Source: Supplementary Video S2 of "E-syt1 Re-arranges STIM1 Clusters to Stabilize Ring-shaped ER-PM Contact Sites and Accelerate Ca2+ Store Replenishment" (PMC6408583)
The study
The authors use live super-resolution microscopy of cultured human HEK293 cells to examine contact sites between the endoplasmic reticulum (ER) and plasma membrane, and how two ER proteins, STIM1 and E-syt1, behave there when ER calcium stores are emptied and refilled.

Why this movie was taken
To view both proteins together near the cell surface. Cells co-express STIM1-EGFP and SNAPf-E-syt1 (far-red SNAP dye), imaged by TIRF-SIM (lateral resolution about 85-100 nm). Stores are emptied with tBuBHQ, a SERCA pump blocker, in calcium-free solution; calcium-containing solution is then perfused in. Per the caption, left: STIM1 (fire colours); middle: E-syt1 (red); right top: E-syt1 intensity (F/F0) at one spot, with '+Ca2+' marking calcium addition; right bottom: STIM1 kymograph. The frames do not label the channels, so the left/middle assignment is not independently confirmed. Scale bars 0.5 µm; trace time bar 5 s. Acquisition is stated as 5.28 Hz; no clock is printed, and which stages the 451 frames cover is unsure.

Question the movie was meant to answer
Do the distribution and shape of STIM1 and E-syt1 signals near the plasma membrane change around calcium re-addition, and how do the two relate in space and time?

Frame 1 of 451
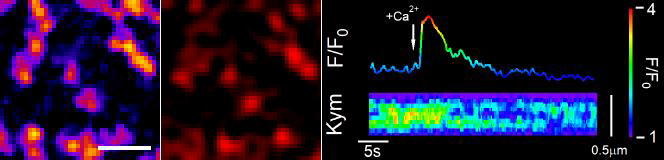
The ER and plasma membrane of this HEK293 cell meet at contact sites where they lie roughly 10-30 nm apart, and two ER-anchored proteins bridge that gap. From other work, STIM1 senses calcium inside the ER: when stores empty, it oligomerises, binds plasma-membrane phosphoinositides and opens Orai channels. E-syt1 responds to calcium on the other side, in the cytosol, where its C2 domains bind the ion, helping it tether the membranes and transfer lipids. With SERCA blocked, readmitted calcium should enter through Orai and raise cytosolic calcium, testing whether E-syt1 recruitment reshapes the STIM1 clusters.

STIM1 already sits in discrete puncta and short elongated patches, as expected of depleted stores, so the cell is probably in the calcium-free stage. E-syt1 is dimmer but occupies many of the same sites, suggesting that some contacts hold both proteins before the calcium rise.

The plots are already complete, so they preview the response rather than mark the present moment. E-syt1 at one spot rises steeply just after calcium addition, then declines over roughly ten seconds. STIM1 starts concentrated mid-contact, then weakens there and persists in patchy flanking bands, perhaps a cluster opening into a ring; simple loss or movement of STIM1 remains possible.

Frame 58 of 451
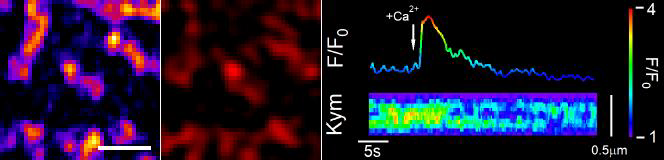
The contacts appear to be in a resting, store-depleted state: STIM1 stays clustered at the same sites, and E-syt1 shows no sustained recruitment. The two neighbouring central STIM1 puncta persist throughout, and E-syt1 keeps returning to roughly the same pair of positions. This strengthens the idea that both proteins share these contacts before calcium rises.

Stable sites do not mean fixed molecules. A faint STIM1 bridge between the two puncta comes and goes, and the longer patches redistribute their brightest parts without dispersing. Probably STIM1 clusters stay anchored to the plasma membrane while the cortical ER between them flexes and single STIM1 molecules diffuse, although noise in SIM reconstruction could add to the flicker. E-syt1 fluctuates as well, and nothing resembles the steep rise in the trace, so calcium entry has probably not yet begun here. STIM1 also shows no lasting central clearing, leaving the proposed ring opening untested.

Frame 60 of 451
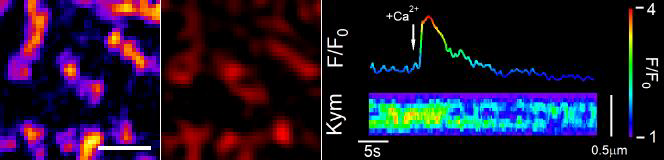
The contacts hold their resting arrangement over these roughly 0.4 seconds. The paired central STIM1 puncta stay in place while the link between them fades slightly and one punctum tightens, which is within the flicker already seen. E-syt1 dims at one central contact and brightens at a contact near the lower cluster group. Calcium entering through Orai across this patch would be expected to raise E-syt1 at many contacts, so these opposite changes look more like local exchange, ER flexing or reconstruction noise than a calcium response.

This short steadiness suggests that the STIM1 clusters are held at the plasma membrane for longer than their internal brightness pattern lasts, but it cannot show whether E-syt1 influences STIM1. The stage also remains inferred: the plotted trace spans only about 37 seconds against about 85 for the movie at the stated rate, so the calcium arrow cannot be matched to a frame.

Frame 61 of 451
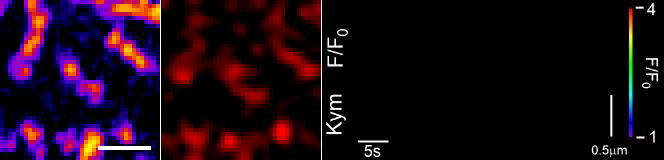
The contacts show no clear biological change in this single step. STIM1 stays at the central paired puncta, the elongated patches and the lower cluster group, and E-syt1 remains at largely the same sites, with brightness shifts no bigger than the earlier flicker. The E-syt1 signal has not risen together across the contacts, so there is still no sign of the response expected from Orai-mediated calcium entry.

The two plots have been cleared, which is a change in the display and not a loss of either protein. They will probably now be redrawn alongside the images. If so, the mismatch in durations need not prevent matching the calcium arrow to a frame, as I said earlier; the traced rise would come roughly 8 seconds into the plot. The near-identical contacts argue against a jump to a very different stage, although the resting, store-depleted state remains inferred. The test is whether STIM1 rearranges at a contact before, with or after E-syt1 builds up there.

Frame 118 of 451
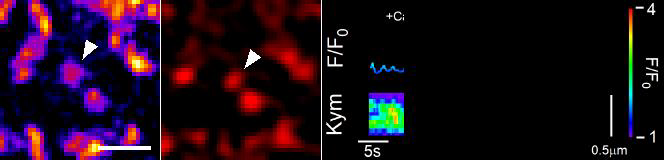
The marked contact still looks to be in its pre-calcium state, and its STIM1 cluster stays one compact punctum. STIM1 there brightens early in the interval, then ends dimmer and broader without ever enclosing a gap. The kymograph's first two seconds show two bands around a dimmer middle, but the cluster itself is compact at that time. The bands probably reflect STIM1 moving across the measured line, so a dim kymograph middle alone will not identify a ring. The neighbouring STIM1 punctum is looser and keeps changing shape, as expected if STIM1 molecules exchange or the cortical ER flexes, but it does not open into a ring either.

E-syt1 at the marked contact wavers without climbing, and its trace stays low. At the neighbouring contact, E-syt1 gathers into a compact spot roughly three times brighter than before, which persists through the later part of the interval beside unchanged STIM1. With no joint rise across the contacts, this looks like local E-syt1 exchange and not a response to calcium entry. The calcium label is only partly drawn, so calcium addition is probably imminent.

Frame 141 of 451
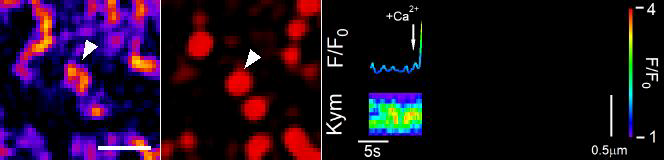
Calcium has now reached the cytosol beneath this membrane, and both proteins reorganise together. Until just before this frame, E-syt1 at the marked contact alternated between a faint loop and a small spot. Then, in three frames (about half a second), it and many other contacts became bright round puncta, while the E-syt1 between them fell by roughly two thirds. Calcium probably entered through Orai and engaged the C2 domains of E-syt1 already in the cortical ER, gathering it at the plasma membrane. The rise follows the calcium arrow by roughly 1-1.5 seconds, perhaps the time for solution to arrive and calcium to build up.

STIM1 changes in the same few frames. The marked cluster roughly doubles in area and bends into two lobes beside a notch, the lower clusters lose about 40% of their signal, and fine STIM1 strands appear in the ER above. The neighbouring STIM1 punctum shifts by about 65 nm. Such a fast, coordinated change suggests that the ER itself is being reshaped, or drawn closer to the membrane where TIRF sees more of it, as calcium arrives. In other cells calcium entry enlarges the junctional ER, though more slowly (PMC5069484). At this time resolution, neither protein clearly leads.

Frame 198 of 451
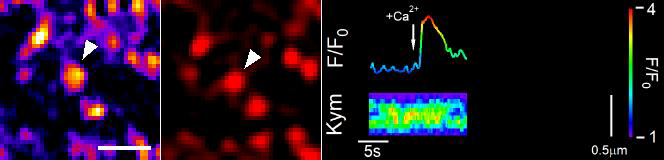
The calcium-driven gathering of E-syt1 peaks and partly reverses. At the marked contact it crests a little over 1 second after its rise began, falls over roughly 4 seconds, then wavers well above its starting level. Contacts around it also dim, while fainter E-syt1 reappears between them, suggesting that some returns to the surrounding cortical ER. Calcium beneath the membrane is probably falling as Orai inactivates and pumps extrude it, loosening C2-domain binding.

STIM1 stays clustered at the enlarged marked contact. From the E-syt1 peak onward it repeatedly bends into a hook, with E-syt1 lying over the hook and its open side, and between times looks filled. The hook has not closed into a ring, and just before this frame it fills again. In the kymograph the centre stays bright through the peak and dims only about 4.5 seconds after the rise, leaving flanking bands. So the cluster's outline changes along with E-syt1, and the dimming of its centre comes later; neither timing proves that E-syt1 causes it.

Nearby, the neighbouring STIM1 punctum brightens, and the curved patch condenses beneath its own E-syt1 punctum. STIM1 therefore seems redistributed, arguing against general store refilling yet.

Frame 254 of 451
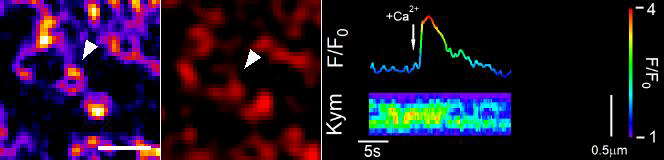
The calcium signal driving E-syt1 recruitment is probably ending. Over roughly 7 seconds by the plot's time bar, the marked contact keeps an E-syt1 punctum at first, then loses it as its trace returns to baseline. Most surrounding contacts lose their compact spots too, and faint, branching E-syt1 reappears between them. E-syt1 has probably unbound the plasma membrane and spread back along the cortical ER.

STIM1 stays clustered and now opens. The marked cluster first closes into a ring around a dim centre about 11 seconds after the E-syt1 rise, while E-syt1 there is still above its starting level. It then fluctuates between elongated, C-shaped and ringed forms, and ends as a small ring with a bright cap. The ring outlasts the E-syt1 punctum, so continued E-syt1 crowding is unlikely to be all that maintains it. A delayed effect, such as lipid transfer or a lasting change in ER shape, is possible.

The neighbouring STIM1 cluster, which keeps its E-syt1, also opens: it becomes a cup late in the interval before turning compact again. Opening is therefore not confined to the marked contact, nor to contacts that have lost E-syt1. Persistent STIM1 argues against substantial store refilling.

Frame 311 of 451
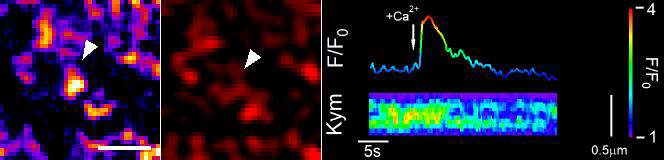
The cell has settled into a post-response state: the E-syt1 trace is near baseline while STIM1 remains clustered and keeps reshaping. Over roughly 8 seconds by the plot's time bar, the trace at the marked contact stays flat and finally dips slightly. E-syt1 spots still come and go there, some compact and bright, so a little recruitment may linger, but they do not build or spread to other contacts. Cytosolic calcium is probably now too low to hold most C2 domains at the membrane.

At the marked contact, the STIM1 ring persists for about a second, then fills into a bright, mostly compact punctum, often with a fainter hook on one side. The kymograph nevertheless keeps two bands until near the end. The cluster has moved slightly since the recording began, so a fixed line may no longer cross its centre, and the images are the better guide.

The neighbouring STIM1 cluster now opens into a cup that repeatedly returns, with E-syt1 still fluctuating beside it. The two contacts thus open at different times, and a direct link to E-syt1 is unproven. Bright STIM1 clusters give no sign of store refilling, probably because SERCA remains blocked.

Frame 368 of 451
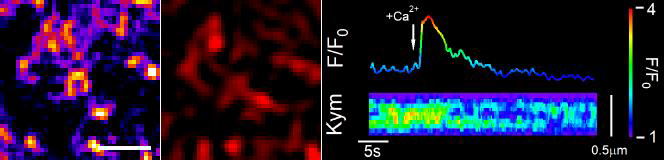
With the E-syt1 trace still at baseline, both STIM1 clusters now open into clear rings. The marked cluster forms a ring early, splits, briefly re-forms, condenses into a bright rod, then opens into a broad ring that lasts through most of the last few seconds. The neighbouring cluster closes into a full ring with a dark centre at the start, returns to that shape several times, then flattens into a bright bar or punctum while the marked ring is widest. Over about 7 seconds by the plot's time bar, each contact therefore cycles on its own.

E-syt1 at the marked contact is in strands and diffuse patches, and its trace stays slightly below its pre-calcium level, through dissociation or perhaps some bleaching. At the neighbour, E-syt1 fades as the ring closes up, and STIM1 stays compact when an elongated E-syt1 patch returns. Ring formation therefore needs no sustained E-syt1 punctum. STIM1 exchange or reshaping of the ER cisterna could suffice, though lasting lipid changes remain possible.

The upper STIM1 patch breaks into fainter branches, regathers, then thins again, but other puncta persist, so general store refilling still seems unlikely.

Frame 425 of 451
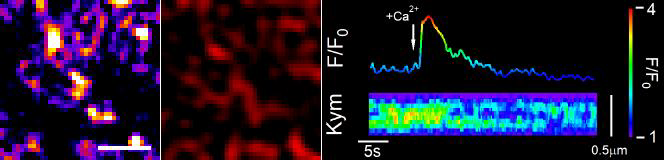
The cell still holds STIM1 at its contacts, and individual clusters open and close on their own schedules. The marked STIM1 ring partly splits, re-forms with a clear centre, then fills and ends as a bright, bent streak. The neighbouring cluster opens briefly into a ring near the start, becomes a wide cup just as the marked one fills, then flattens into a bar. The two are sometimes open together and sometimes not. A cell-wide calcium change should move them together, so local STIM1 exchange or ER flexing is the likelier cause. The upper patch that broke into branches gathers again into a bright punctum, so that break-up was reversible.

E-syt1 remains in faint, branching strands, with one now crossing the central contacts, and its compact spots do not last. STIM1 therefore brightens without matching E-syt1 recruitment, and bright puncta late in the interval argue further against store refilling.

The plots are finished and no longer advance, so placing this after the calcium response is an inference from the images' apparent continuity.

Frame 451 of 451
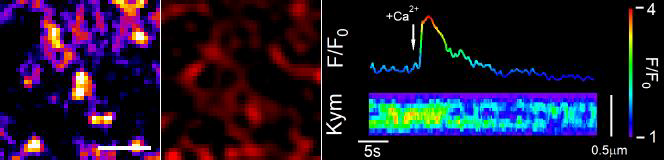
The cell ends the movie with its calcium response over and its STIM1 contacts intact but still reshaping. Over these few seconds the marked STIM1 cluster runs through another cycle: it opens into a ring with a clear centre, closes within about a second into a bright rod, splits into two lobes, curves into a C and ends elongated. The neighbour curves open, stays cupped longer, then flattens to a bar, so the two overlap without keeping step. Local STIM1 exchange or ER flexing still fits best, though these gaps approach the resolution limit.

E-syt1 remains a faint, looping network with brief spots and no joint rise, consistent with protein spread through cortical ER. Persistent STIM1 fits stores that are still empty, as expected if the SERCA blocker remains present.

The lasting change is in the behaviour of the clusters. Neither central cluster held a closed ring before calcium, yet both keep opening long after the E-syt1 pulse has faded. Bleaching alone would dim a cluster without hollowing it, although a noisier late image could exaggerate small gaps. The E-syt1 pulse thus coincides with the start of a lasting change in STIM1 shape, but causation remains untested.

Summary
STIM1 senses ER calcium and clusters at ER-plasma membrane contacts when stores empty; E-syt1 binds cytosolic calcium and tethers the same membranes. With SERCA blocked, STIM1 held puncta at sites partly shared with E-syt1, and the two central clusters showed no closed rings (frames 1-138). By the plot's time bar, calcium was added at about 7 s. E-syt1 rose steeply at about 8.5 s, gathering into puncta at many contacts within about half a second (frames 139-142) while E-syt1 between them fell by two thirds, probably as calcium entered through Orai. In the same frames the marked STIM1 cluster roughly doubled in area and bent, lower clusters dimmed and fine STIM1 strands appeared elsewhere. E-syt1 peaked near 10 s, partly declined by 16 s (frame 198) and returned to baseline at roughly 20 s. The marked STIM1 cluster was repeatedly hooked from the peak, first closed into a ring at frame 222, and kept switching between compact, curved and ring shapes to frame 451; its neighbour did the same from about frame 234. The plots finish before the movie ends, and the stated frame rate would make all intervals about 1.4 times longer.

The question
Largely answered for timing and shape, not for cause. E-syt1 puncta form together soon after calcium addition and dissolve by frames 254-311. STIM1 begins to reshape in the same few frames, so neither clearly leads. Full opening comes later: the kymograph centre dims about 4.5 s after the E-syt1 rise, and closed rings appear from frame 222, while E-syt1 is falling. Before calcium, the two clusters changed shape but never ringed; afterwards both ring repeatedly, long after E-syt1 has left. E-syt1 overlaps or borders the curved STIM1. The movie does not show that E-syt1 does the reshaping, because calcium arrives at the same moment. Two well-followed contacts, drift of the marked cluster along a fixed kymograph, rising noise and the assumed channel identities limit the conclusion.

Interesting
First, the ER itself probably changes shape. The same study's other recordings show an ER-membrane marker and an ER-lumen marker also opening into rings within seconds of calcium addition, so STIM1 leaving the centre of an intact cisterna is unlikely to be the whole story. In mast cells, calcium entry enlarges junctional ER, and the enlargement outlasts STIM1 clustering (PMC5069484). I am moderately sure; imaging STIM1 together with a luminal marker at one contact would test it.

Second, neighbouring STIM1 clusters open and close out of step, and their openness shows no correlation late in the movie. Local STIM1 exchange or ER flexing may reshape them once they can open. I am fairly sure the rings are real, though the gaps approach the resolution limit. What E-syt1 or calcium leaves behind, perhaps altered phosphoinositides after lipid transfer, is a guess; cells lacking E-syt1, E-syt1 without its lipid-transfer domain, and recordings without calcium addition would test it.

Third, E-syt1 between contacts thins as puncta form and reappears as they fade, suggesting it is drawn laterally from cortical ER already nearby. I am moderately sure, but ER moving closer to the membrane within the TIRF field could contribute, and could also explain the sudden STIM1 gain. Photoactivated E-syt1 tracking with a luminal ER marker would separate these, and C2-domain mutants would test calcium dependence.

